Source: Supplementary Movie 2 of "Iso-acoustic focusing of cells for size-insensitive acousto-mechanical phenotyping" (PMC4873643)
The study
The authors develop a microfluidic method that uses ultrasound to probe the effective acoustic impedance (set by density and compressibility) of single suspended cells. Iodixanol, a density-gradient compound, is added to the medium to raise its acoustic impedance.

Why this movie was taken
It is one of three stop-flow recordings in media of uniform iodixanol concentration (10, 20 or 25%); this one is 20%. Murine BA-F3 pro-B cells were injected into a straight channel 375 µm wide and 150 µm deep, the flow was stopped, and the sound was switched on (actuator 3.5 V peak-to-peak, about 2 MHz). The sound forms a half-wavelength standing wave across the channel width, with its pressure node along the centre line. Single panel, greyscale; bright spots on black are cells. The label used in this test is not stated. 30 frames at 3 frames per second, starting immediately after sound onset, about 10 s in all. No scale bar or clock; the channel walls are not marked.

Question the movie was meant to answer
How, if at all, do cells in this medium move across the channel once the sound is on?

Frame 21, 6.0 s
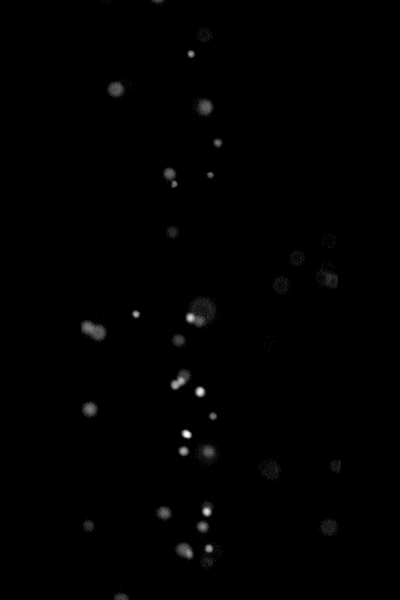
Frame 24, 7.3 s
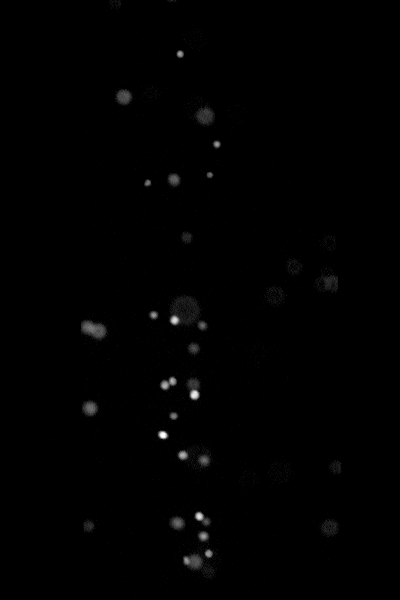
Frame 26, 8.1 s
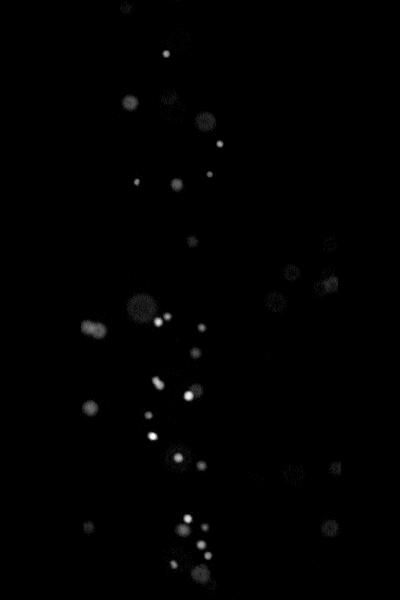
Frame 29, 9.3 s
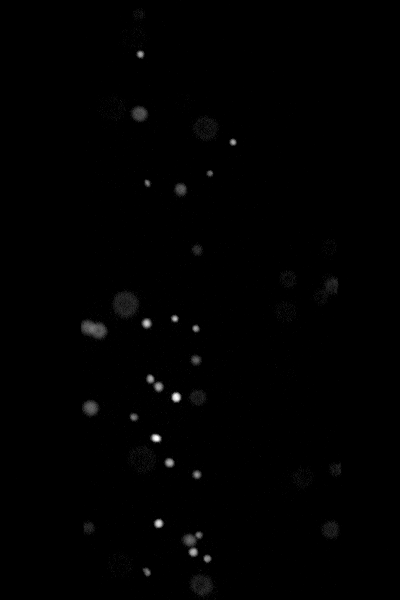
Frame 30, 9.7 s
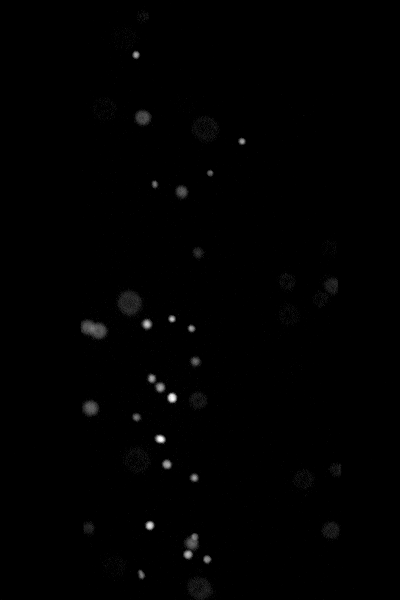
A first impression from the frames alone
Cells that leave from almost exactly the node turn back well short of the wall. Seen: the small dim cell passes through the centre line around 6.0-6.4 s, runs outward, brakes and turns near 9.3 s about 75 µm from the left wall. The huge faint body, which lingers within about 10 µm of the centre line, turns at roughly 60-65 µm from the wall near 9 s. In the first outward wave several cells reached within about 10-30 µm of a wall. Established: in an ideal symmetric roll, a streamline passing very close to the node also passes close to the side wall. Inference: turning this early suggests an inward bias during the outward run. A weak positive contrast, meaning impedance slightly above 20% iodixanol, would give this sign. Finite-size exclusion from the faces or non-ideal rolls could too. It could turn an undecided result into a sign for the mean contrast.

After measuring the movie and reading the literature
Some circulating cells turn back earlier than expected
In a medium that nearly matches their acoustic impedance, seven cells carried outward late in the movie turned back 64-108 micrometres from the side wall; lopsided liquid rolls, perhaps with a slight inward pull, could explain it, but the movie cannot separate the two.

In 20% iodixanol most tracked BA-F3 cells circulate instead of gathering at the centre or walls. The first reader noted two cells that left from near the centre and turned well short of the left wall. Both turns are there: about 77 µm for the small dim cell and 64 µm for the huge faint body, at frames 28-29, with both moving back by frame 30. In all, 7 of 7 completed later turns lie at 64 µm or more from the wall, against 3 of 14 first-wave turns on the left and 4 of 8 on the right.

The inference of an inward bias lacks its deciding tests: there are no beads and no frames after 10 s. The tests I could run are mixed. Four cells can be compared with themselves. Two contract clearly (36 to 100 and 84 to 108 µm), one is unchanged within error (56 to 64), and one goes nearer the wall (99 to 77). The last two are the named cells. Compared only with first-wave cells that began within 40 µm of mid-channel, the later turns do not differ significantly (p=0.14), and the movie's end favours early turners.

The premise also weakens. Of nine right-side cells that reached the centre, five crossed and continued left, which ideal symmetric rolls forbid. The huge body is a defocused ordinary-looking cell whose blur peaks on its outward run, so it probably moved towards the opposite face. Being near the mid-line is therefore not the same as riding the outermost streamline.

In a symmetric model, zero contrast gives turns at about 31-43 µm and positive contrast brings them inward. The reader's sign logic thus holds, and exclusion from the faces is too weak. Of eleven fitted tracks, eight prefer positive, one zero and two negative contrast, but nine need a drift away from the in-focus face faster than buoyancy should give. The model is incomplete and the sign is not fixed. I did not simulate lopsided rolls; known thermoacoustic distortion is only an analogy.

The paper plots these tracks in Supplementary Fig. 3, sketches a crossing cell and classes the pattern as zero contrast. Its gradient measurement, about 1.68 against 1.661 MPa s/m for this medium, favours weak positive contrast; its Fig. 2 counts more negative than positive cells at 20%. What is new is only the turning distances and four same-cell comparisons. A 2023 study by the same group, seen only as a citation, may already cover them.

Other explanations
1. Non-ideal or 3D rolls alone, contrast zero: about 30%. For: 5 of 9 cross the centre; face change of track 7 (inferred from blur); near-face speed amplitude up to about 80 µm/s (80th percentile) against about 14 µm/s for ideal Rayleigh slip at the nominal 15 J/m3, though the local energy is unknown. Against: no direct measurement; not simulated.
2. Positive contrast in ideal rolls alone: about 10%. For: sign in the model; 8 of 11 fits. Against: 5 of 9 crossings, 2 of 4 same-cell pairs, poor fits without vertical drift, two negative fits.
3. Finite-size exclusion from the faces alone: about 3%; the zero-contrast model gives turns at 31-49 µm for 6-10 µm radius, including an assumed 2 µm/s settling.
4. Selection by the end of the movie: about 5% as the whole cause. It inflates the wave difference; it cannot explain tracks 3 and 18.
5. Tracking or focus artefact: about 2%. Paths and brightness are continuous in montage; fits that jumped between overlapping cells were discarded.

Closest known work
Nearest paper opened: PMC4873643 (source). Same tracks, quadrant crossing sketched, zero-contrast class, independent impedance. Left as new: only the turning distances and the same-cell comparison (N=4).
PMC7615610 (passages read): same group's stop-flow gradient method; says streaming limits separation of near-zero-contrast cells in homogeneous media. Different cells (neutrophils, K562); no turning distances in the passages read.
PMC7618165 (passages read): thermoacoustic streaming about 15 times faster than acoustic streaming, with a skewed pressure field and asymmetric flow; no cells. Whether this happened here is untested.
Not opened, lead only: Rezayati Charan, Berg and Augustsson 2023, Phys Rev Appl, on three-dimensional motion of cells at near-zero contrast in homogeneous media (seen in the reference list; not found by search). It may already contain this result.

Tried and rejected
Wider image, earlier turn: rho 0.71 in 6 cells, permutation p=0.14, and width mixes size with focus; not claimed. Contrast zero from speeds in the 10% and 25% movies: 20.0% iodixanol if streaming is ignored, 23.3% if 41 µm/s is subtracted from the 25% movie; sign at 20% depends on that correction. Gaussian tracking jumped between overlapping cells, so for those frames I used linked detections and the montage. Buoyancy as sole cause: required drift too large.

